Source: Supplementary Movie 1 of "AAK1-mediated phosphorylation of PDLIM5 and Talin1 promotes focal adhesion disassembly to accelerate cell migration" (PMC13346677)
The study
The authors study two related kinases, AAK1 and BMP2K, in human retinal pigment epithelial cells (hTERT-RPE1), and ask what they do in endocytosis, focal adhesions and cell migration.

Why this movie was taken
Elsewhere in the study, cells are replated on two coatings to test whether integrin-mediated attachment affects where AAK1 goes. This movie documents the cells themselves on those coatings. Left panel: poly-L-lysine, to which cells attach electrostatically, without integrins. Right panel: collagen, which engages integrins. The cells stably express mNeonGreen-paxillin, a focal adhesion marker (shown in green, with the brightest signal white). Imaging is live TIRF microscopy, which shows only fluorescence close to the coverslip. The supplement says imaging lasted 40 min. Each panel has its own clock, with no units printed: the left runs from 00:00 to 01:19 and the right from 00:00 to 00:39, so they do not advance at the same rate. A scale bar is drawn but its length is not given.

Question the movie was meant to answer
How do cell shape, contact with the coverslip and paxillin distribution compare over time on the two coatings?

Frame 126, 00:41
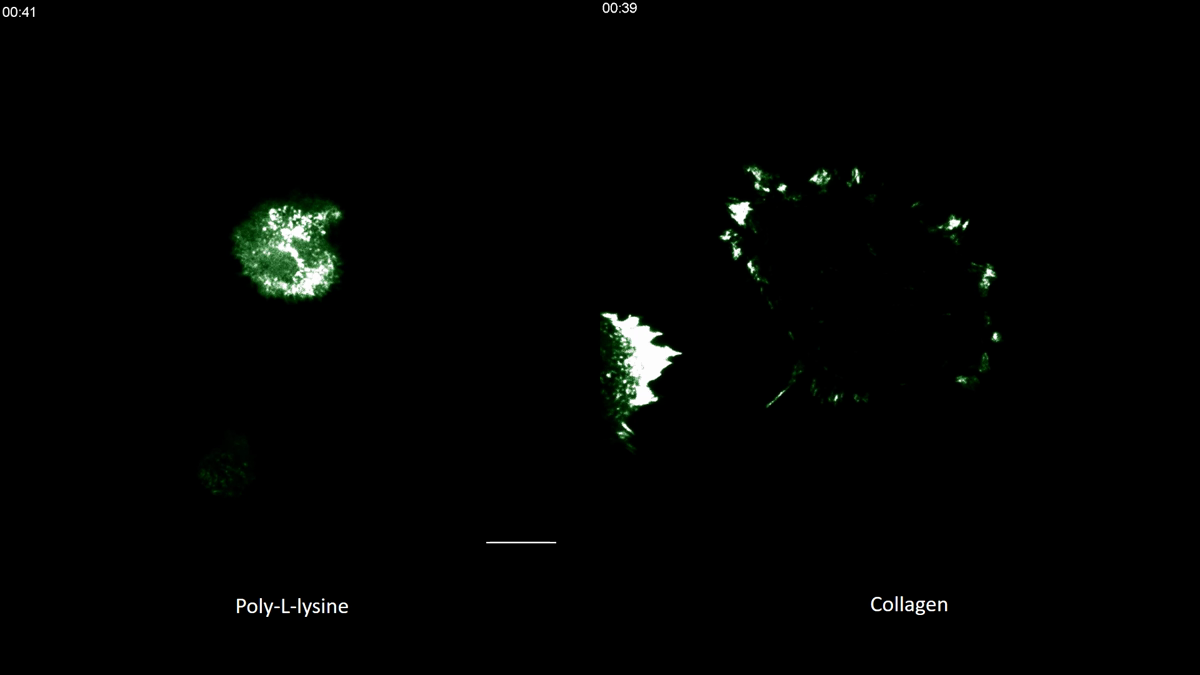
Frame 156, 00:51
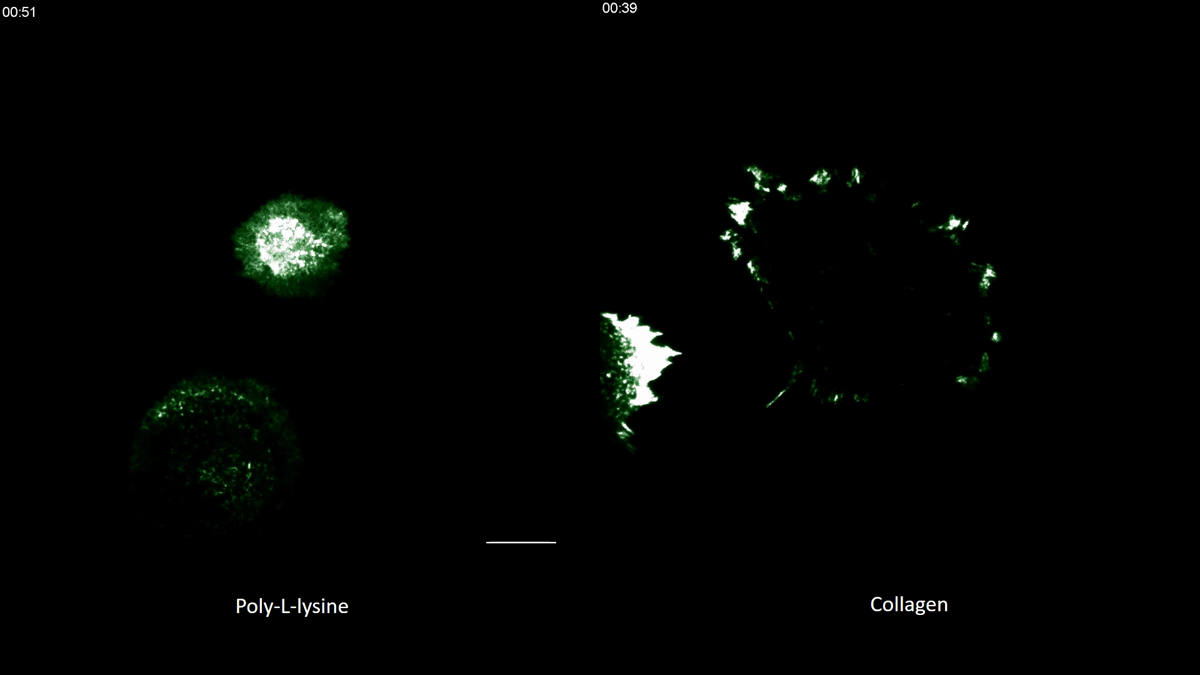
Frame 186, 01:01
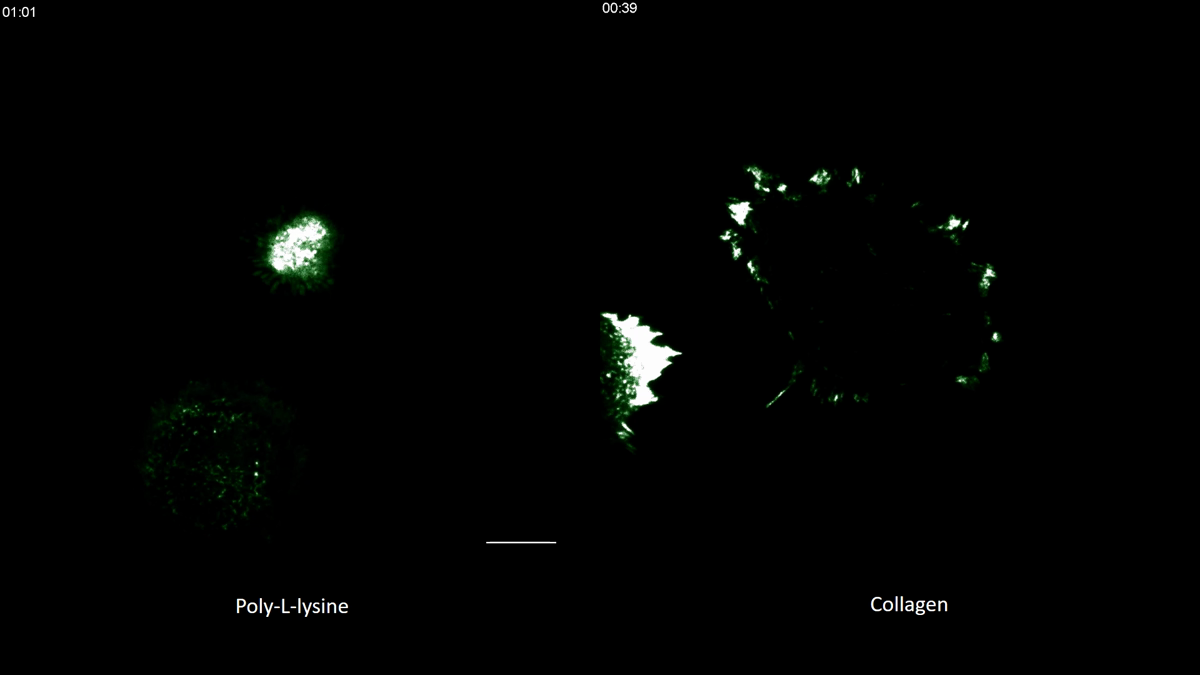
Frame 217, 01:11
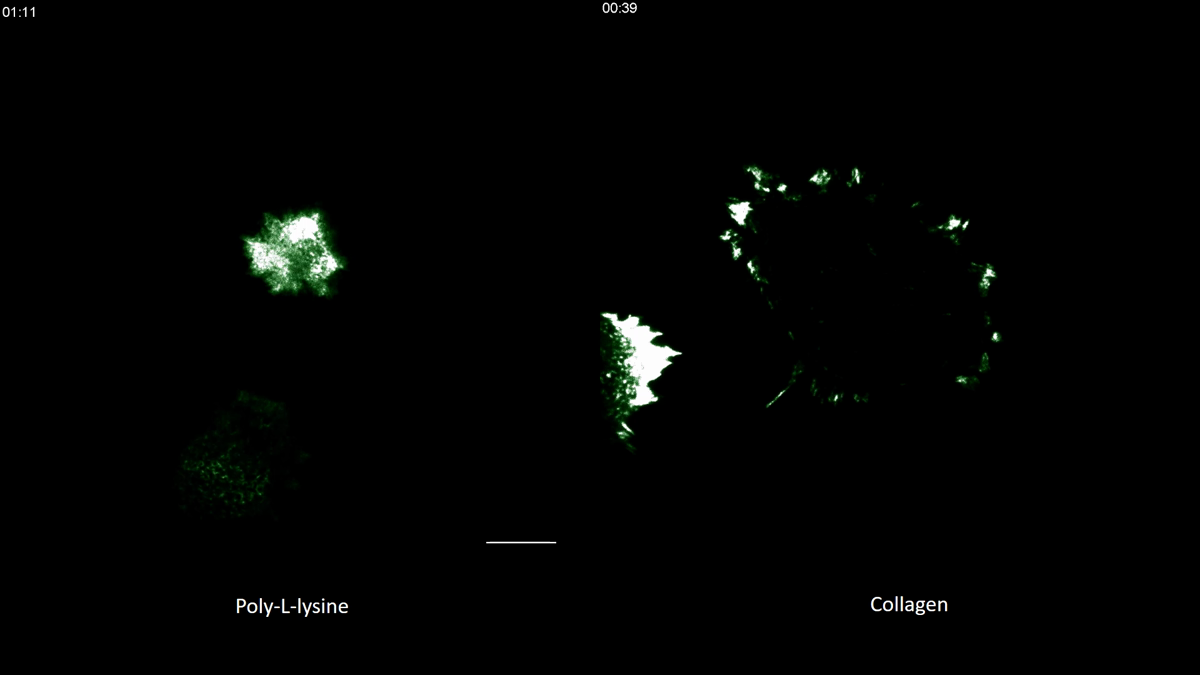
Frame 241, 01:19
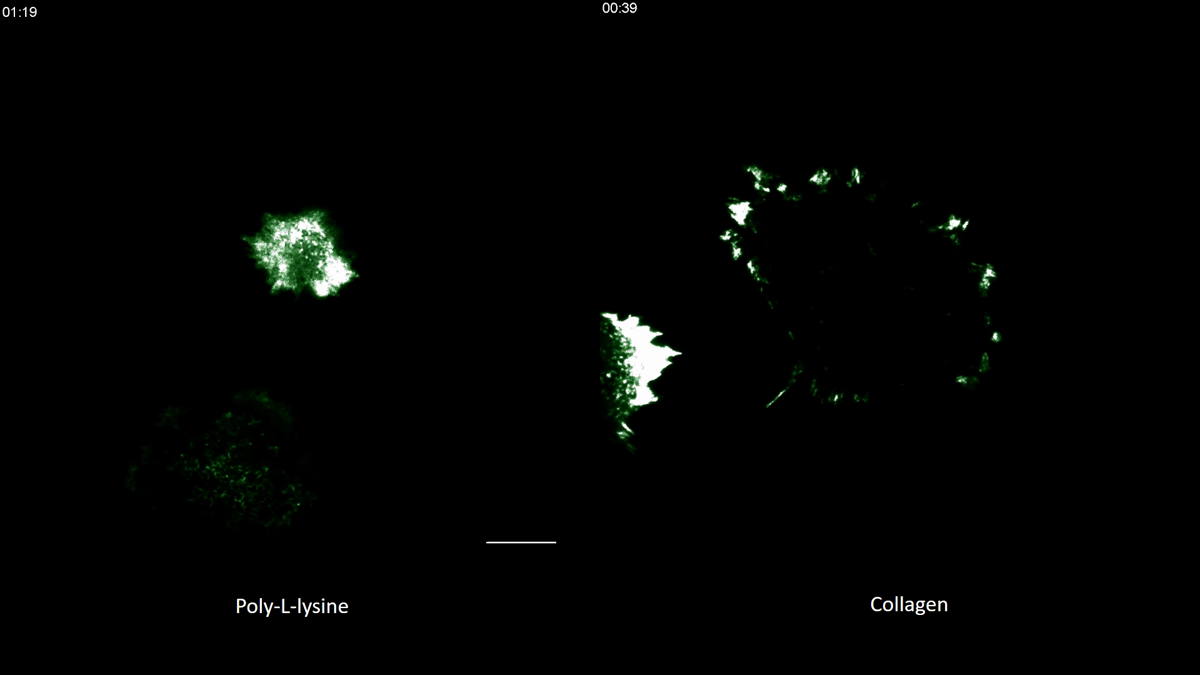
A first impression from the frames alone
Margin contact appears beyond a dim gap, twice in the same cell. Seen: from about 00:44 faint paxillin patches appear well outside the small speckled contact. They join into an arc beyond a dim gap, and puncta later occupy the gap. From about 01:09 to 01:19 the same order begins again. Established: TIRF sees only structures close to the glass, and integrin-led spreading usually extends the contact continuously. Inference: the cell overhangs the coating and lands its rim first, so the underside is arched and its membrane settles later. The rim could be a lamellipodium, a ring of blebs, or membrane finding patches of secreted matrix. The repeat makes a chance touch less likely.

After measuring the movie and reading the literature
One cell's rim appears before its underside
In one of two cells on a charged coating, signal near the glass twice appeared at the outer rim, beyond a dark gap; the first time the gap then filled and the whole contact shrank back almost to its earlier size before the second attempt began.

On poly-L-lysine, cells are held by charge and the paper's legend says they do not spread. The dim cell is more active than that. For the first third of the movie it touches the glass over a small speckled patch. It expands modestly around t23-30, mostly contiguously, and shrinks. It then makes a larger attempt. Within one image, t43 to t44, cloudy paxillin signal appears well outside the core on the east; at t45 the space between reads zero on the display while the rim does not. The rim extends from east through north to west into an arc, while the south stays low. By about t54-58 the gap has filled with spots and the whole underside brightens. The contact collapses from 21,460 to 2,831 px by t67. From t68 outer patches again appear beyond a dark gap and are still accumulating when the movie ends.

The observation is right, for 1 of 2 PLL cells and 2 of 3 expansions, but the fill-in was completed once. The gap is partial, at most 33 of 72 directions up to t58, and it is even wider during retraction (42 of 72 at t61-63). Display clipping means dark is below the floor, not necessarily empty. A looped file, a second cell and a shared focus shift do not explain it.

The interpretation is partly supported, because nothing here measures height. A thin sheet whose edge reaches the glass before its underside fits the concentric rim, sideways joining and shared retraction. A published still shows small patches past a dark gap on PLL in both paxillin and AAK1, which weakens the idea that only paxillin is missing, though a still cannot tell landing from retraction. Inward slip of the rim is seen on some sides only. Blebs landing in a ring stay plausible, since early spreading is known to bleb in TIRF. Serum proteins could help, as the medium held 10% FBS; second landings overlap the first, but rotation controls allow chance, and the first did not reuse the previous footprint.

The paper does not describe this. The nearest paper I opened reports talin-null cells whose circumferential lamellipodium detaches and collapses. What remains new is the rim-first order on PLL, in one cell. The brighter neighbour does not show it and the other movies use collagen. It is a modest lead: image membrane, actin and interference reflection together, in serum-free medium, in many cells.

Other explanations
1. Blebs landing in a ring, about 25%. For: early spreading shows rapid blebbing in TIRF with lateral propagation; episode B starts as separate patches. Against: in episode A patches last many images and merge into a smooth arc; the bleb cycles described are much faster, but the time unit here is uncertain. The test (Rho-kinase inhibition, brightfield or membrane label) is not available.
2. Membrane close throughout, with paxillin alone missing in the gap, about 15%. For: only paxillin is imaged and the gap is clipped; on collagen, disjoint paxillin is normal (3-22 detached components per image from t15, a count that includes adhesions and is only illustrative). Against: PLL outer patches are cloudy rather than streak-like; AAK1 shows similar outer patches in Fig. 5b. Test (membrane marker) not available on PLL.
3. Serum or secreted matrix patches capturing the edge; can coexist with any above, about 10% as main cause. For: medium had 10% FBS; 100, 95, 90 and 69% of the far patches at t68-71 lie on the episode A early landing area. Against: overlap with the whole earlier footprint is 64-70% by rotation alone and 13-23% of rotations match or beat it; episode A itself landed 0-2% on the previous footprint.
4. Separate cell, shared focus change or looped file, under 5%: contradicted by joint retraction, opposite change in the neighbour, distinct images.

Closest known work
Nearest: PMC4749545 (opened). Talin-null fibroblasts on fibronectin with Mn2+ make circumferential lamellipodia, with dot-like paxillin and integrin at the periphery, that detach and collapse. Same: sheet spread without stable adhesions, then collapse. Differs: genetic loss, fibronectin; no rim landing beyond a gap in the passages read.
PMC2581916 (opened). Fibroblasts spreading on fibronectin in TIRF: early blebbing, lateral propagation of edge activity; in the example the bright-field edge matches the TIRF edge. Differs: contiguous edge, fast periods.
PMC3914813 (opening only): transient lamellipodia appear, travel and retract. No contact height.
PMC12462985 (opening only): integrin-independent adhesion under compression. No rim-first order.
Left as new: only the rim-beyond-gap then fill order on PLL, in one cell.

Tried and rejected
Looped or duplicated frames: loop exists but both episodes fall in one pass. Shared focus shift: neighbour changes oppositely. Return to the same landing sites: overlap high but not beyond rotation chance. Universal inward slip of the rim: seen NW and loosely N, not E. Faint ring left after collapse: could be membrane remnants or codec residue. First detached-patch test on the bright cell was contaminated by the dim cell's rim and redone with a tight crop. Conversion to micrometres not attempted.

